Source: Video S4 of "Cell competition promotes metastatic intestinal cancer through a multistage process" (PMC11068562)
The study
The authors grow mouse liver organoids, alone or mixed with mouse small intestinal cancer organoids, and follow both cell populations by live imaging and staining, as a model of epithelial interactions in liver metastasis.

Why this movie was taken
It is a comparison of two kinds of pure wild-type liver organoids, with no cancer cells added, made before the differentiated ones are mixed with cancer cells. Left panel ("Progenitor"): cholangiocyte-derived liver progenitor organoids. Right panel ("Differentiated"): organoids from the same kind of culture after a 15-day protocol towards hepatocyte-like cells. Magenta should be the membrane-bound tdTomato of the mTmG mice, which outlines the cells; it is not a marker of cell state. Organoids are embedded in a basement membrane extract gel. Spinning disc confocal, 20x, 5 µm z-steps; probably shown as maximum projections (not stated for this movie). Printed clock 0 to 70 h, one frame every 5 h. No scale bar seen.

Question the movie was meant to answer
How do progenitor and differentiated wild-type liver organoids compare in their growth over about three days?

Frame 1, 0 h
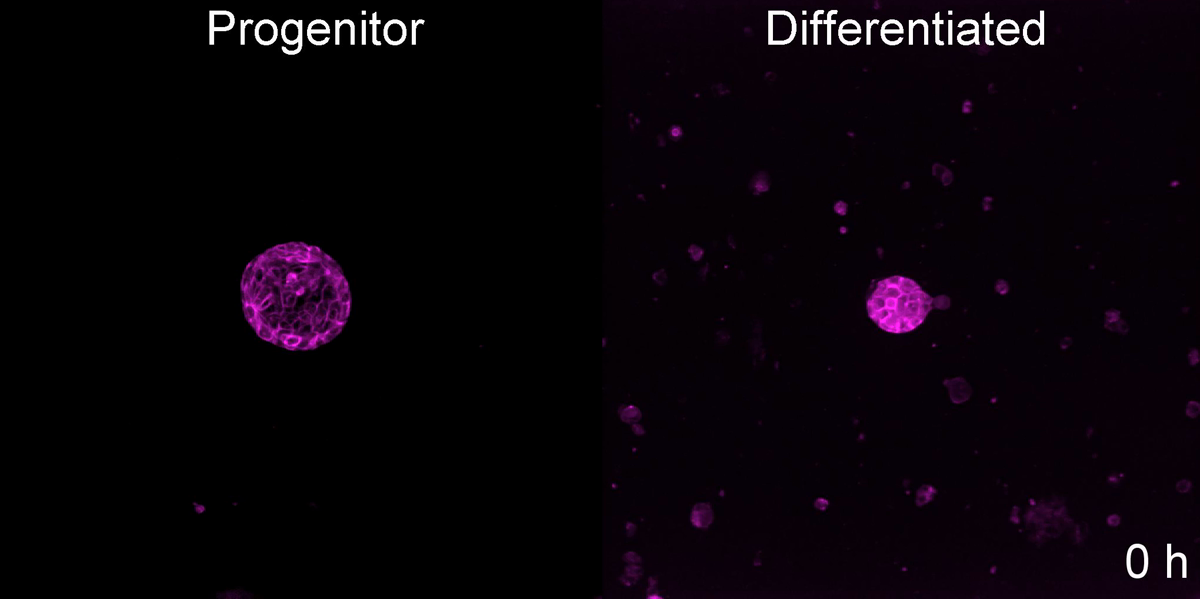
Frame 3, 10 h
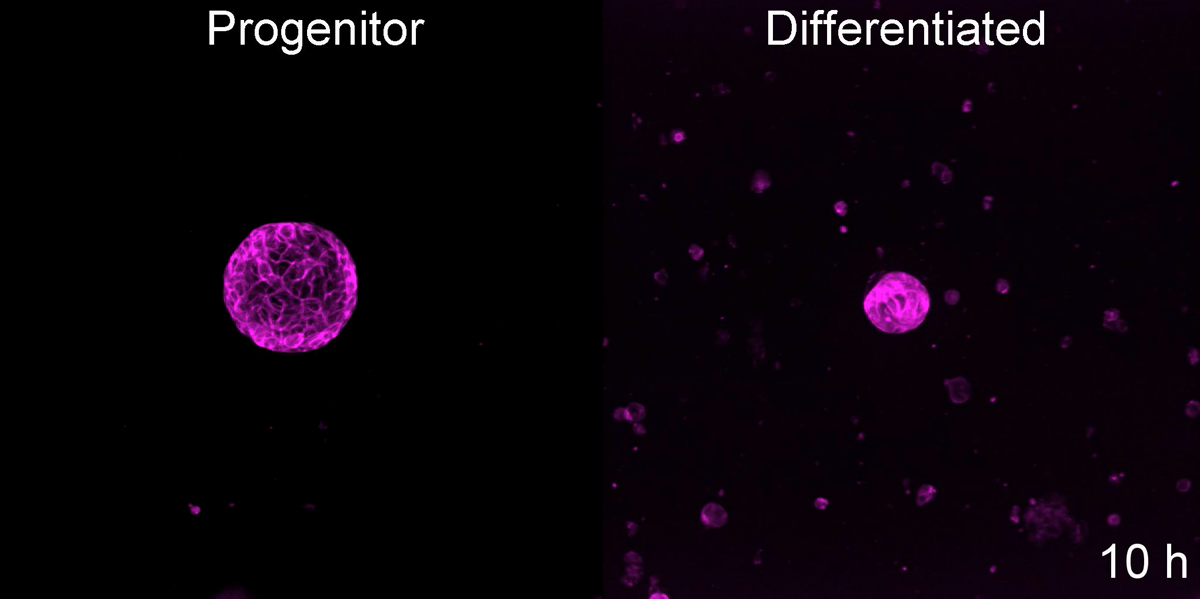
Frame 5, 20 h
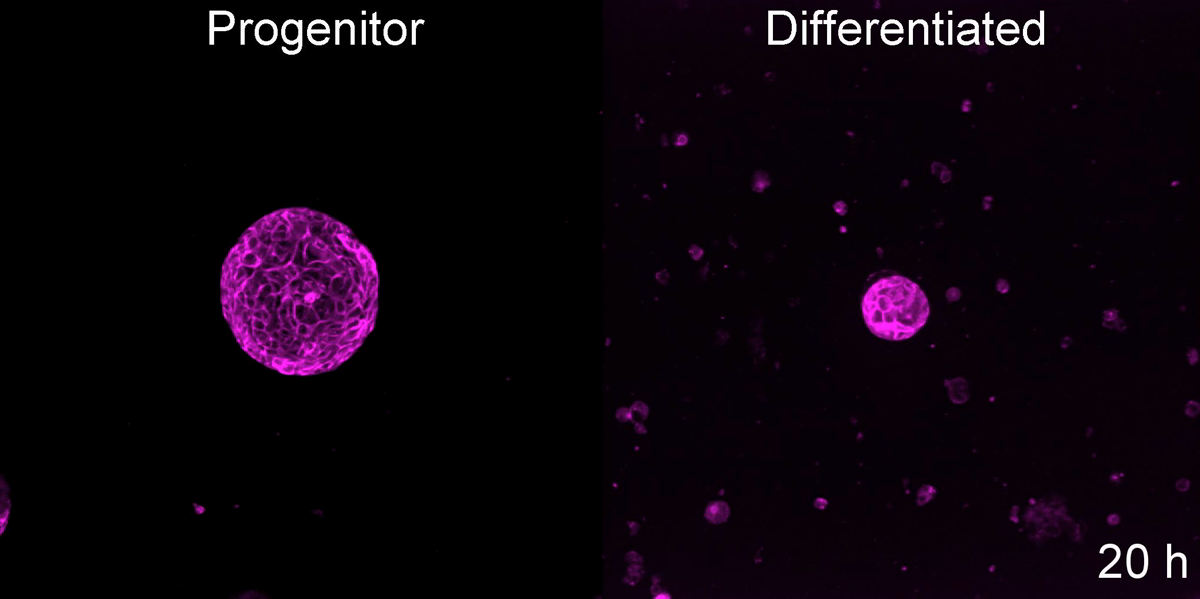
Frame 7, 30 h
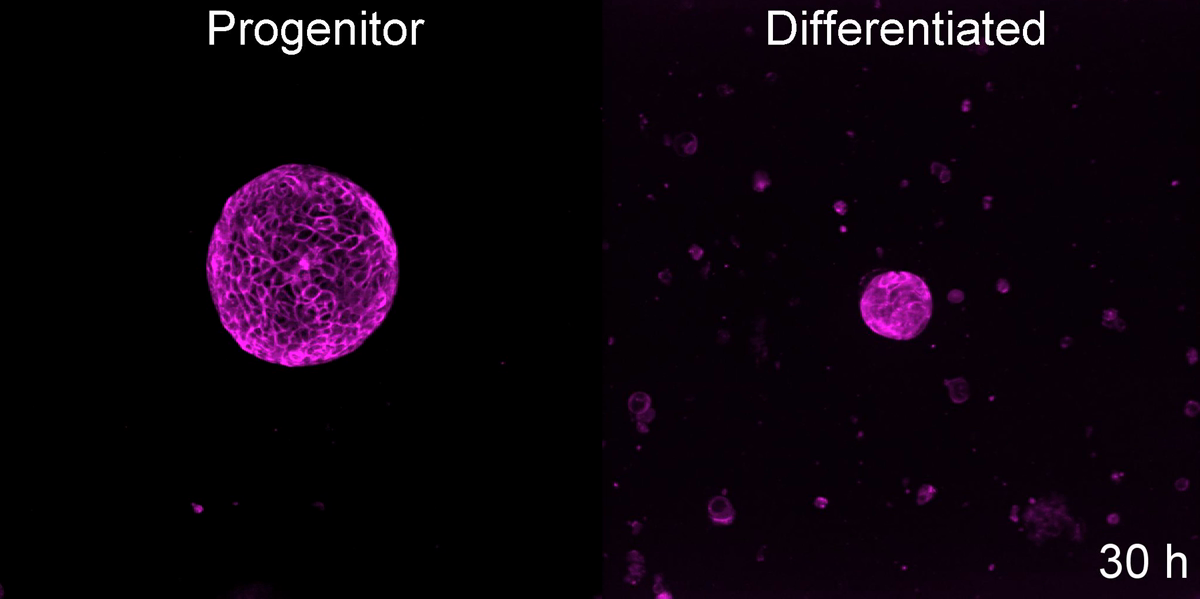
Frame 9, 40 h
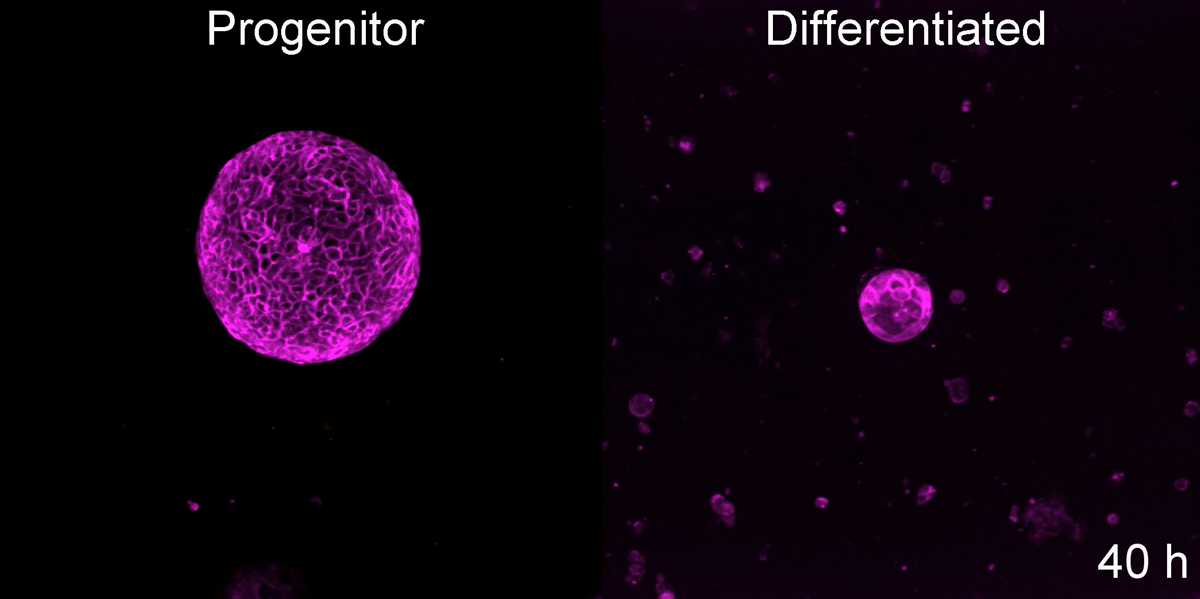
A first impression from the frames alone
The bodies that inflate and collapse also move through the gel, while neighbouring bodies stay put. Seen: by eye, the three small bodies that change most (the one that becomes a crescent ring and then folds, the compact one that opens into a wide ring, and a bright one that looks ring-like by 30 h) each shift gradually by about a third to a half of the ball's starting width over 70 h. All three move broadly toward the ball's side of the field. Compact specks between them, the spiky debris patch, the already hollow ring beside the ball and the ball itself barely move. A shift of the whole field cannot explain that. Inference: these could be living few-cell cysts displaced by their own swelling and leaking, cell clusters migrating through the gel, or bodies lying in a gel layer that creeps differently. The notes describe the filling cycles but not this movement. Coupling of volume cycles to displacement in small epithelial cysts would be worth knowing, and it argues against inert debris.

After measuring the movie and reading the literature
Cysts drift with gel, plus small own moves
Three small cell clusters beside a liver organoid shift sideways over three days, but 17 of 31 tracked objects on the same side of the gel shift the same way, so about half or more of the motion looks like shared gel movement; two of the three clusters also show a small early move of their own, with no good evidence that swelling drives it.

What could not be tested comes first. The movie is probably a projection, so depth is unknown; there are no beads and no viability stain. The cause of the movement therefore stays inferred.

The first reader saw three shape-changing bodies slide toward the ball while their neighbours stayed put. The sliding is real in 3 of 3: about 26, 20 and 35 px to the right over 70 h. The contrast is not. Of 31 other objects tracked on the left, 17 move right by more than 9 px and 29 move right at all. Many are specks, punctate debris or dim blobs with no visible lumen. On the right, 54 of 54 end within 5 px. One time curve, slow and then steady, covers 98.9% of the movers' displacement. A dim blob touching the most changeable body goes 22 px beside it. The best reading is that gel creeps on that side and carries what it holds. Video S6 shows a shared, uneven motion too.

Two measurements go against creep as the whole answer. Two bodies (A and C) travel farther than all 31 reference objects, and the third (B) farther than 29. And neighbours in the plane agree no better than chance (p 0.69), so the creep must differ between depths, which cannot be checked; brightness and sharpness gave no help.

What remains is small movement of their own in 2 of 3. C moved 17 px in 20 h, farther than 31 of 31 references, while the adjacent speck moved under 1 px; later they moved nearly together. A moved 8.5 px in that time, also beyond all references. B is two bodies that change places and then look like one, by fusion or overlap, and cannot be judged.

Is swelling the driver? Not shown. C made most of its move before its wide ring at 30 h, and its steps do not follow area change. A's and B's do, but both numbers come from the same outline, so the test is weak. A's early shift does overlap its first opening, so a link is not excluded.

The paper uses this movie only to show lack of proliferation, and Fig S5A' crops away most of the moving edge. The nearest paper opened, PMC7903752, already describes size cycles, cluster migration, rotation and fusion in biliary cancer and pancreas organoids; PMC6514079 describes migrating chick organoids. What is new is at most slow own movement of two bodies in one field. The practical lesson is to measure motility here against local debris: registering the whole field alone would leave up to 27 px of apparent migration in specks.

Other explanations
1. Swelling and leaking drive the movement: about 0.05 as main cause, about 0.12 for the residual movement. For: step size and area change correlate in A (0.71) and B (0.67), and A's early shift (5-15 h) overlaps its opening from a compact spot. Against: step and area come from the same mask, so shape change makes both; C, the clearest independent mover, gives -0.06, and 12 of its 16 px come by 10 h, before the wide ring at 30 h. Specks that never swell also travel up to 27 px.
2. Active migration of the clusters as main cause: about 0.2. For: A and C exceed 31 of 31 left tracks at 20 h and at 70 h. Against: nearest references carry the larger share for A and B and nearly half for C.
3. Whole-field drift: excluded; after registration right-hand tracks end within 4.6 px while left-hand ones reach 27.
4. Optical or stitching fault at the left edge: about 0.05; fast and slow objects are side by side and displacement builds smoothly.
5. Push by the growing ball: unlikely; the bodies move toward it. The bud on its right was not tested.

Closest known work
Nearest: PMC7903752 (opened by keyword), light-sheet movies of cholangiocarcinoma and pancreas organoids. It reports size oscillation (inflation, sudden collapse, frequent below 400 µm diameter), migration of seeded clusters through matrix before they form spheres (example 10 µm/h over about 250 µm), rotation and fusion. Same: small epithelial bodies that cycle in volume and move. Differs: cell source, much faster movement, and no link between cycles and displacement in the passages read.
PMC6514079 (opened by keyword): about one in ten chick gut organoids move through Matrigel at 10-20 µm/h. Same: whole-organoid movement. Differs: tissue and speed (C about 1 µm/h over its first 20 h).
PMC12238380 (abstract only): lumen fusion. PMC7618379 (abstract only): drift as a general imaging problem. Two searches for gel creep gave no direct match.
Left as new: at most slow own movement of 2 bodies in a differentiated liver culture.

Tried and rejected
Brightness and sharpness as stand-ins for depth: no relation. In-plane smoothness of the motion: not found (p 0.69). Step-versus-area correlation: confounded by the mask. The first automatic track of the speck beside C was captured by C and replaced by a local centroid from hand-set starting points. Tracking in S2 and the progenitor panel kept only 3 and 2 objects. My first draft credited creep with almost all of the motion; the comparison with all 31 left tracks went against that and I lowered it.

